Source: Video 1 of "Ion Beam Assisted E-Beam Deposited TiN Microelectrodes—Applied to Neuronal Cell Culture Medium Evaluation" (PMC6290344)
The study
The authors make microelectrode arrays with a new titanium nitride coating and test them with neuronal networks derived from human embryonic stem cells (line Regea 08/023), grown in two media: neural differentiation medium (NDM) and BrainPhys (BPH).

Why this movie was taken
It is an example of a control culture without electrodes, on laminin-coated cell culture plastic in NDM (label "NDM" at the top). Neurospheres pre-differentiated for 8 weeks were cut into small cell aggregates (about 50–200 µm) and plated; filming in a Cell-IQ incubator-imager began after 10 days in adherent culture. Companion movies show BPH on plastic and on a coverslip. Single panel, greyscale transmitted-light view that looks like phase contrast; no fluorescent marker is described for the movie. One image per hour for 26 h; the file has 260 frames but only about 26 distinct images, so each is repeated. No clock is visible; a black box covers the lower right corner; scale not known.

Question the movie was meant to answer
How do the cells and the network they form in NDM on plastic behave over about a day?

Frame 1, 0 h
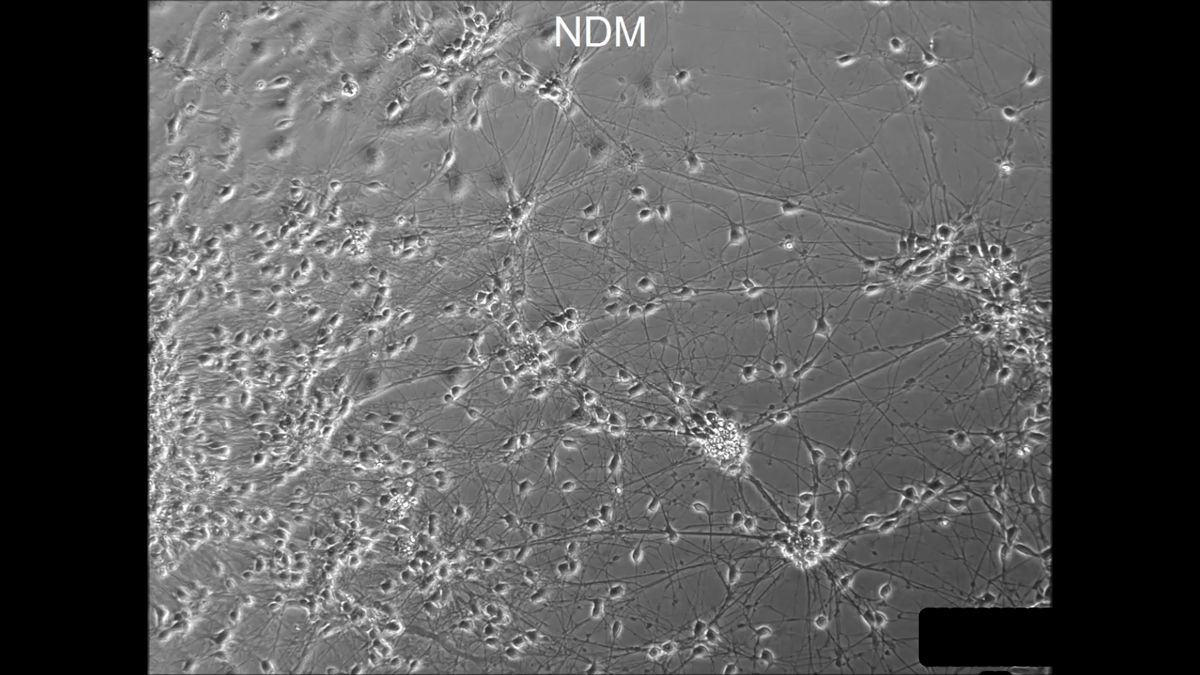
Human neurons and their precursors, derived from embryonic stem cells, have spread out of plated neurosphere pieces and wired themselves into a network after ten days on laminin. In such cultures, integrins bind laminin and give growth cones traction; microtubules and actin then extend and steer the neurites, while immature cells migrate along the substrate or along existing fibres. Neurites that adhere to one another bundle into fascicles, and tension in those bundles can draw cell bodies into clusters. Astrocytes may be present too, but without markers phase contrast cannot settle cell identity.

The network is already well connected. A crowded population, probably the outgrowth of a plated aggregate, thins into scattered, phase-bright somata, many with one or two tapering processes. A fine neurite mesh fills the spaces between them, and thick, straight fascicles join compact clusters, suggesting the bundles are under tension. The cluster at the centre of the close-up holds tightly packed, highly refractile small bodies, which could be rounded, dying cells and debris or simply piled-up cells.

The day of hourly images will test whether this network in NDM is still remodelling: whether somata migrate, clusters merge, fascicles tighten and cells survive. Electrical activity and synapses are not visible here.

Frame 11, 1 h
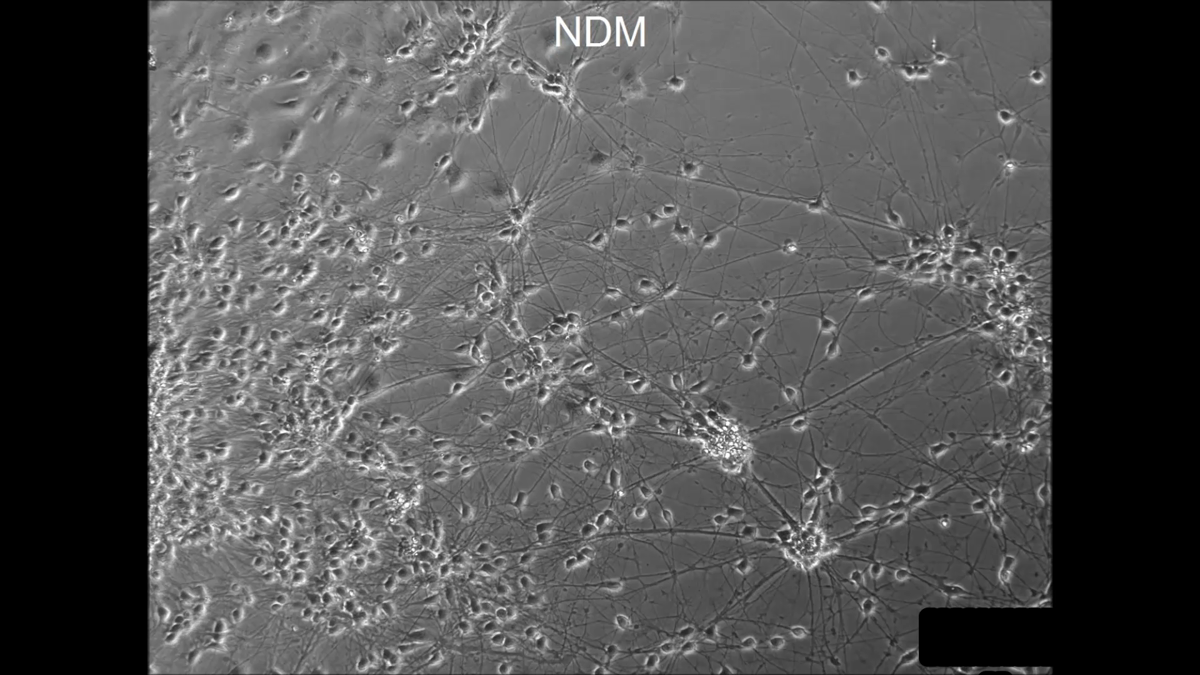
Individual neurons or precursors are migrating through a scaffold that is holding still. Within one hour, many scattered somata have shifted by about a cell length or more, while the large clusters and the thick fascicles between them keep nearly the same positions. A small refractile body near the lower cluster, probably debris or a dead cell, also stays put, so the somata are not simply drifting with the field.

Much of the movement follows existing fibres. Above the lower cluster, loosely spaced cells now sit closer together along its neurites, and the row of somata on the fascicle beside it has rearranged into a tighter chain. Adhesion to neurites probably guides them, with microtubule motors and actomyosin advancing the nucleus into a leading process, as in other migrating neurons. Neurite tension could also pull somata along. Hourly sampling leaves some cell identities uncertain. The bright bodies in the central cluster persist, so their nature remains open.

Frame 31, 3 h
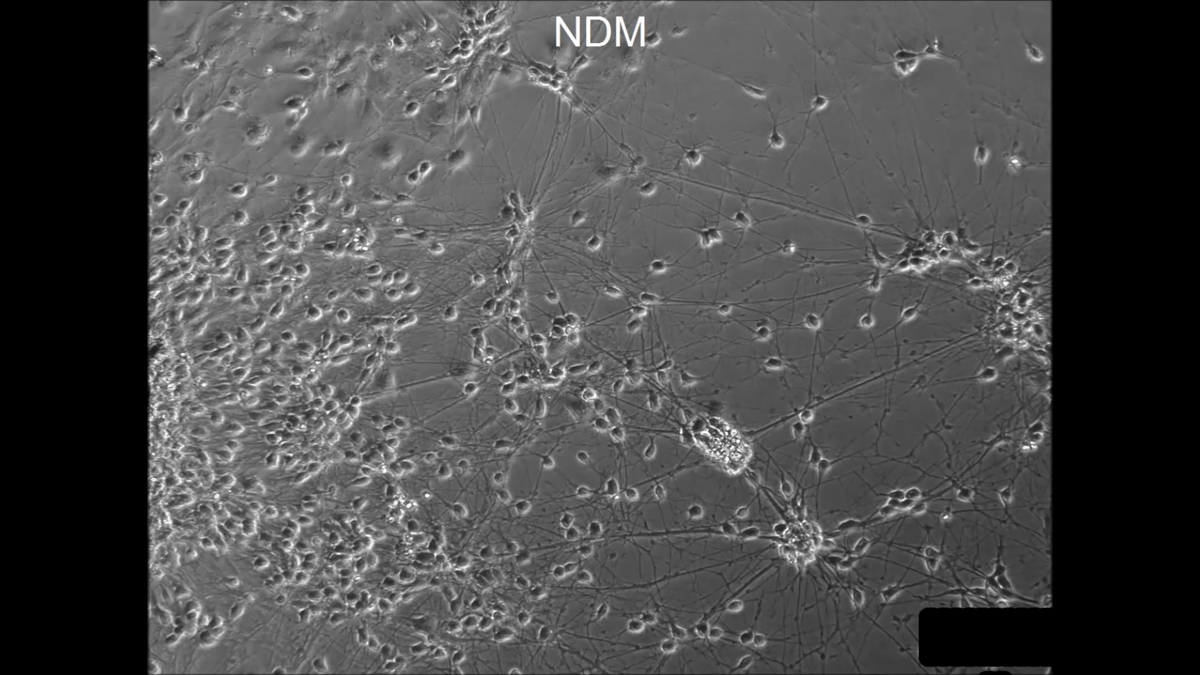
Migrating cells are now gathering into compact groups along the fibres, while the large fascicles still link the same clusters. On the fascicle beside the lower cluster, the chain of somata draws together at 2 h, then forms a tight knot of about six cells by 3 h, leaving a sparsely occupied stretch next to the cluster. These cells are therefore not simply travelling into the nearest hub. Cell-cell adhesion probably holds them together once they meet, although local tension in the neurites could also have pulled them into a knot.

The central cluster has rounded into a smoother oval, and its bright bodies fill more of its length. Cohesion and actomyosin contraction could compact it this way, but a focus change might contribute, and whether those bodies are dying remains unresolved.

Single cells keep moving, some into the sparse area near the top, where they take teardrop or spindle shapes with thin processes, as migrating neurons often do.

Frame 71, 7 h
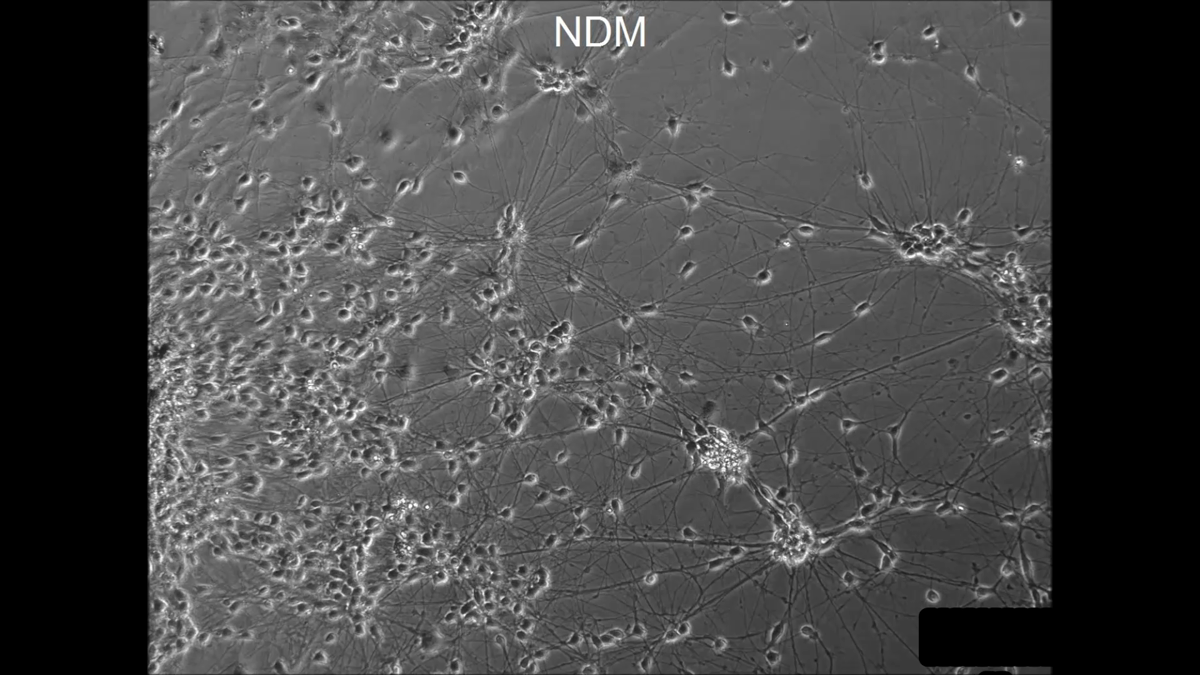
Cells keep flowing along the fascicles, so the small groups they form are short-lived while the main hubs move far less. The six-cell knot beside the lower cluster loosens by 4 h, partly regroups at about 6 h, and is strung out along its fascicle by 7 h as elongated somata; those contacts were weak or temporary. Over the same hours, elongated somata fill the bridge between the central and lower clusters, probably using its bundled neurites as a track, although their origin and net direction are unclear at hourly sampling. The two clusters are not quite fixed: their centres are now closer than at the start by roughly one soma width, as tension in that bridge could produce.

Other cells do consolidate: the arc of somata in the upper right hub draws into a rounder cluster with neurites radiating from it. Cell-cell adhesion plus tension in those neurites could explain this, with motile cells joining.

The central cluster loses its smooth oval outline and becomes ragged, so its earlier compaction was not lasting. Its bright bodies persist, and their viability remains unresolved.

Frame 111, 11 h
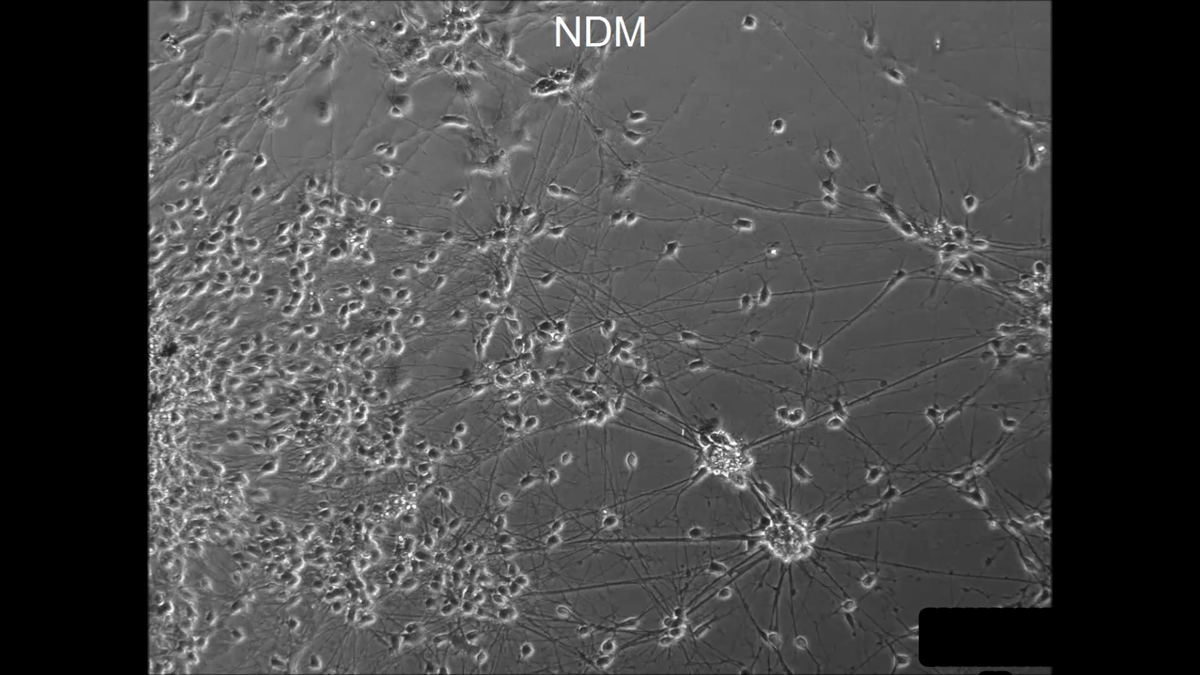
The central and lower hubs are being drawn together while cells move along the wiring and reshape them. Between 7 and 11 h their centres approach by about one more soma width, which puts them roughly a quarter closer than at the start. Tension in the fascicles bridging them probably contributes. The lower cluster packs into a rounder ball by 9 h, with taut neurites radiating from it, and stays compact to 11 h. Meanwhile the bridge loses many of its elongated somata and shows its bare fascicles. Some of those cells probably joined the lower cluster, but hourly images cannot prove entry.

The upper right hub does the opposite: its somata loosen and string out along the fascicle, so its consolidation at 7 h was reversible.

Between hubs, single cells still meet and part. Three or so gather beside the long fascicle around 9 h, separate, and a touching pair lies there at 11 h. That fascicle stays straight throughout, although the cells on it come and go. Nearby, a thin neurite becomes a thicker, straighter strand, perhaps by bundling; an elongated soma at its hub end suggests that part of it is one migrating cell's long process. The central cluster's bright bodies persist.

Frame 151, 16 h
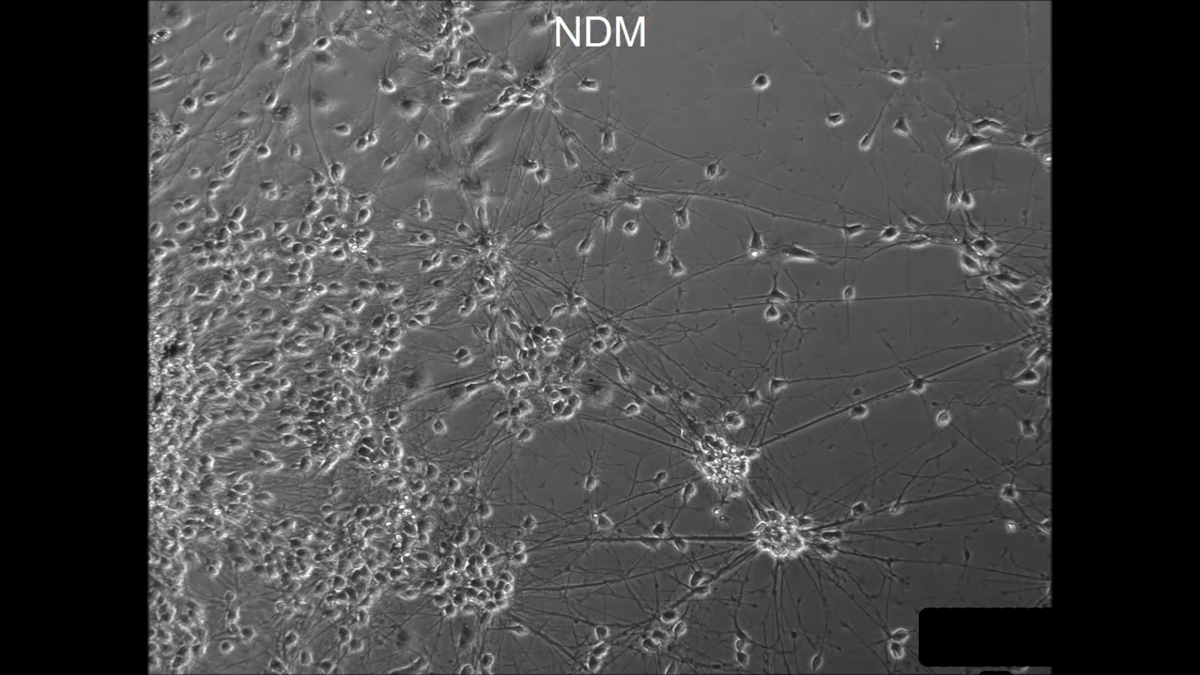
At the neurite hub beside the crowded outgrowth, cell bodies and fibres are sorting further apart. The hub has been a focus of radiating fibres since the start; at 11 h somata trailed below it in a loose vertical column. By 14 to 16 h that column has broken up, few somata sit at the focus, and just below it scattered cells draw into a cobblestone-like group. Mobile somata probably travel along the fibres and adhere to one another, though hourly images cannot show whether the same cells made that move.

Single cells also spread into the bare area above the crowd and along the fascicle to the upper right hub. That hub shifts outward, and its once straight fascicle bows, so smaller fibres and hubs are movable. The oblique strand near it disappears as an elongated soma slides back along it, away from the hub, leaving a thin tail that is then lost, which fits one bipolar cell withdrawing its process.

The central and lower clusters keep approaching and are now about a third closer than at the start; the lower one stays compact. Small refractile fragments appear just outside the central cluster at 15 h, perhaps debris from a dying cell, though no cell can be seen to die.

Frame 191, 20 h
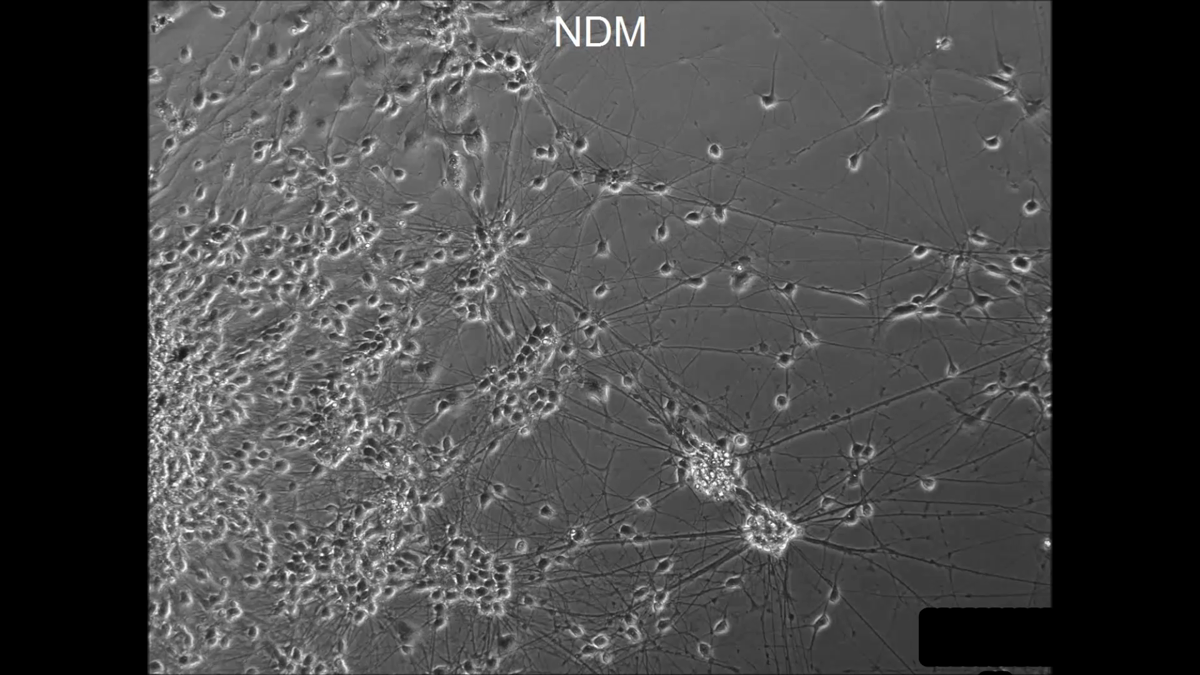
The central and lower hubs continue to be drawn toward each other, and by 20 h their centres are nearly two-fifths closer than at the start. Because the change is relative, field drift cannot explain it; contractile tension in the short neurite bridge, or an altered balance of pull from other fascicles, probably does. In rat hippocampal cultures, straight fascicles linking soma clusters were likewise read as tensed cables that draw clusters together [PMC3222678]. The lower hub has the smoothest, most compact outline by 18 to 20 h, and the small refractile fragments beside the central hub are no longer distinct at 20 h.

The cobblestone group also consolidates, its somata pressing together by 18 h and then stretching into an oblique band, as adhesive cells under directional pull might. The neighbouring neurite hub keeps its radial fibres while somata regroup below its focus.

The upper right hub gathers at 17 to 18 h, then disperses along its fibres. The bowed fascicle leading to it is straight again, suggesting restored tension.

A flat, granular cell above the neurite hub looks unlike the neurons and may be glial, but no marker confirms this.

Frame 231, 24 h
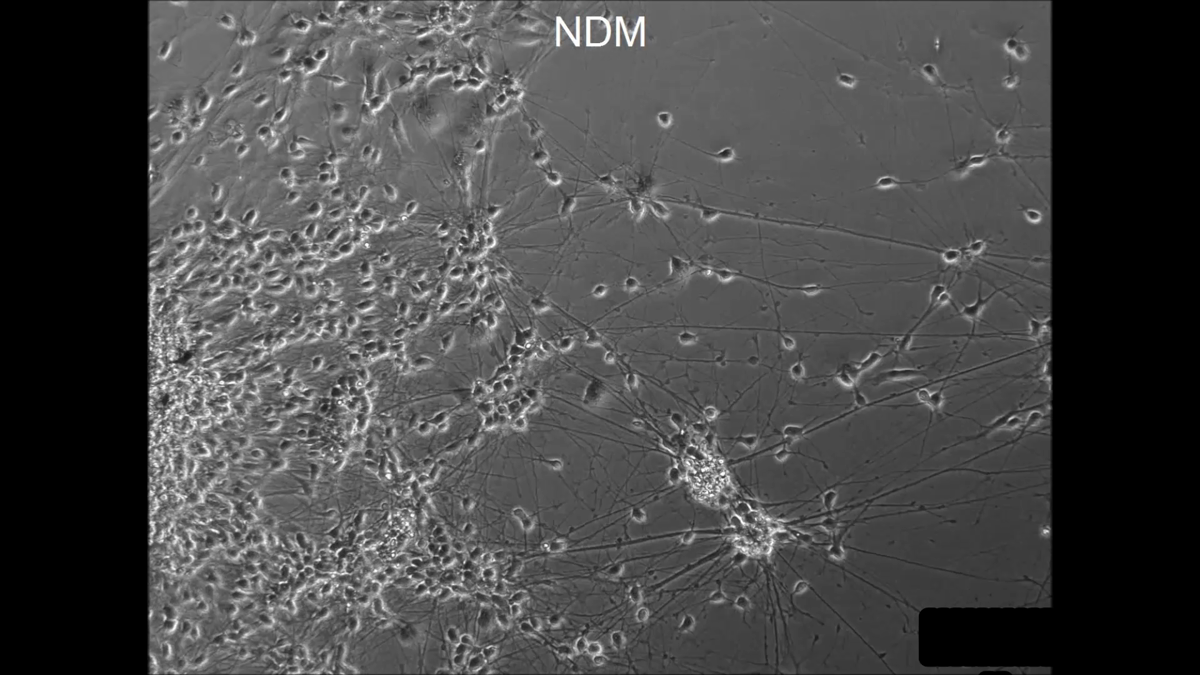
The central and lower hubs keep closing at much the same pace as in the previous few hours, until their edges nearly touch at 24 h. The central hub stretches along the axis joining them, with somata packed into the narrowing bridge, as expected if contractile neurites and cell adhesion pull the hubs together. They have not clearly fused, and the lower hub has lost its smooth outline.

Toward the upper right hub, somata gather around the old point where fibres converge at the start of the long fascicle, giving it a starred look around the dark, granular flat cell lying there. This is a lasting fibre node gaining cells for a few hours. Farther along, cells form an oblique chain leading toward another fascicle, so the network is still rerouting its traffic. In the older neurite hub, somata gather around and below the focus.

Above that hub, three large, rounded, refractile cells stand out at 23 h and are gone an hour later. One of them lies about where the granular flat cell was at 22 h, and a granular flat cell is there again at 24 h, so that cell probably rounded up and spread again. Such brief rounding suits mitosis in progenitors or glia, but no daughters can be traced, so detachment or death remains possible for the others.

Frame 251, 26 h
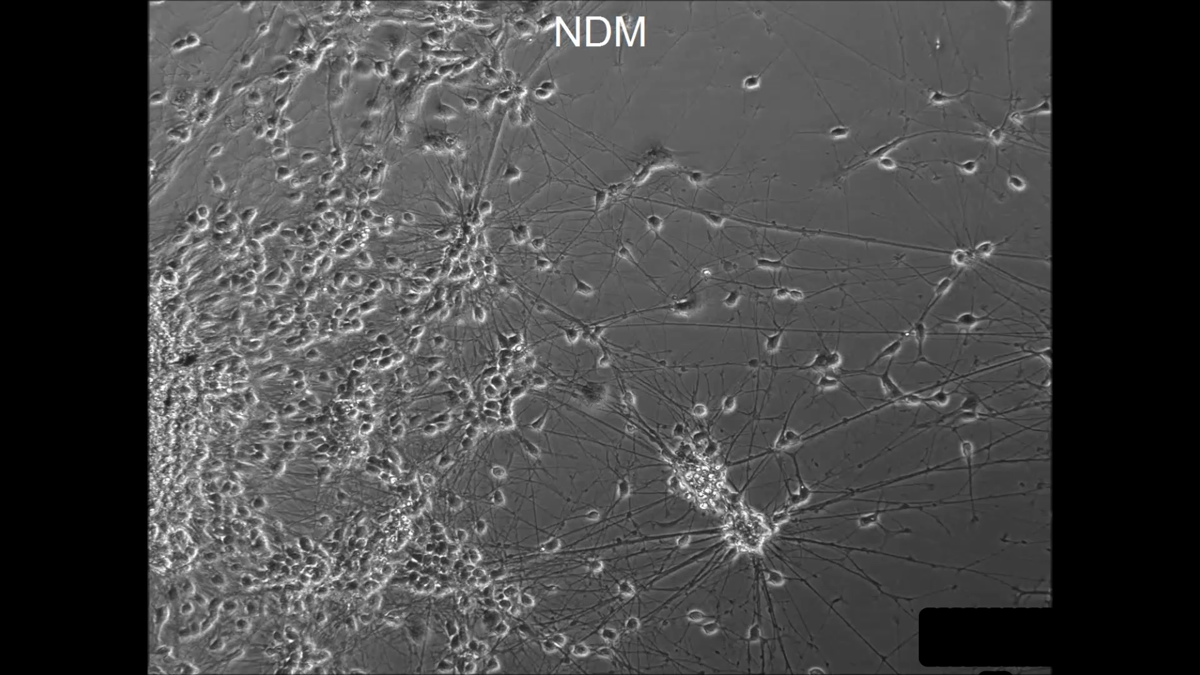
The two largest hubs have now met: their somata form one continuous, dumbbell-shaped mass at 25 to 26 h, although a waist between them shows they have not blended. Their centres are less than half as far apart as at the start. Neurite tension probably brought them together, and cell adhesion may now hold the contact. The bright bodies in the central hub persist, their viability still unresolved.

Above the neurite hub, several strands give way to one thick, straight fascicle by 25 h, as expected if neurites zip together. In olfactory explants such zippering is driven by adhesion between axon shafts, and tension opposes it [PMC5478281]. Somata stay packed below the hub's focus, while the neighbouring cobblestone group narrows into a column with a smoothly curved edge, probably under pull.

On the long fascicle, the somata gathered at the fibre node disperse. The node itself remains, and the dark, granular, possibly glial cell beside it stretches into an arch with others strung along it.

Over the day, single cells in NDM stay motile and small groups remain reversible, while the central and lower hubs coarsen and the open field between the outgrowth and the far edge becomes visibly sparser. The movie cannot show whether this changes signalling.

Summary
Human neurons and precursors form a mechanical network here: adhesive somata move along neurites, and fascicles under probable tension link the hubs. At 0 h, a crowded outgrowth thins into a fine mesh with a few compact hubs. Most single cells in the open field leave their position by more than half a soma width within an hour, and small groups form and dissolve, such as the six-cell knot at 3 h that had loosened by 4 h. The upper right hub gathers at 7 h, loosens by 11 h, regathers at 17–18 h and then disperses. Two fibre foci, one beside the outgrowth and one at the start of the long fascicle, are there from the start and last while somata come and go around them.

The central and lower hubs approach almost steadily from about 2–3 h. Their centres are a quarter closer by 11 h, nearly two-fifths closer by 20 h, and less than half the starting distance apart at 26 h, when they are joined but still waisted. Contractile neurites and cell adhesion probably drive this coarsening.

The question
The movie answers the question partly. In NDM on plastic, cells remain motile, neurite connections persist, and the network remodels throughout the day. Somata change position between 0 and 3 h, and the two main hubs approach through 11 and 20 h and join by 26 h. The upper right hub becomes sparse and the open field holds roughly a third fewer detectable somata at 26 h than at 0 h; some probably joined clusters or left the view. Large-scale clustering therefore coexists with local dispersal.

The frames show no widespread collapse or detachment, but viability is unmeasured. Cell type, synapses and electrical activity are also not visible. The companions do not isolate the effect of the medium. The BrainPhys field on plastic is too crowded to show comparable hubs. The BrainPhys coverslip field retracts around growing rounded gaps crossed by straight fibres, so tissue-scale contraction is not unique to NDM. Each condition is one field at a different density.

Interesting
First, the network may be pulling apart into two domains. The lower hub, the radial focus and two small refractile bodies shift toward the outgrowth, and the central hub moves mainly toward the lower one. The upper right hub, however, moves outward up to 16 h, and a refractile body beyond the lower hub travels steadily outward to the field's edge by 20 h. Opposite movements rule out simple field drift. I am fairly sure of them but not of their cause: one side may be pulled by the outgrowth, the other by cells out of view. Laser-cutting a fascicle on each side and measuring recoil would test tension. Blebbistatin alone would be ambiguous, since in olfactory explants it stopped coarsening without a visible effect on axon tension [PMC5478281].

Second, the joined hubs keep a waist at 26 h. They may be slow to fuse, or neurites may hold them apart. Contact is clear, but the outcome is not. Longer filming with differently labelled cells would show mixing, and calcium imaging would show whether activity becomes coupled.

Third, dark granular flat cells lie at the node of the long fascicle from 0 h and above the radial focus later on. The latter probably rounds up at 23 h and spreads again by 24 h. They could be dividing glia that anchor neurites. Their identity is a guess; GFAP, S100β and βIII-tubulin staining after filming, with a short-interval movie of the rounding, would test it.

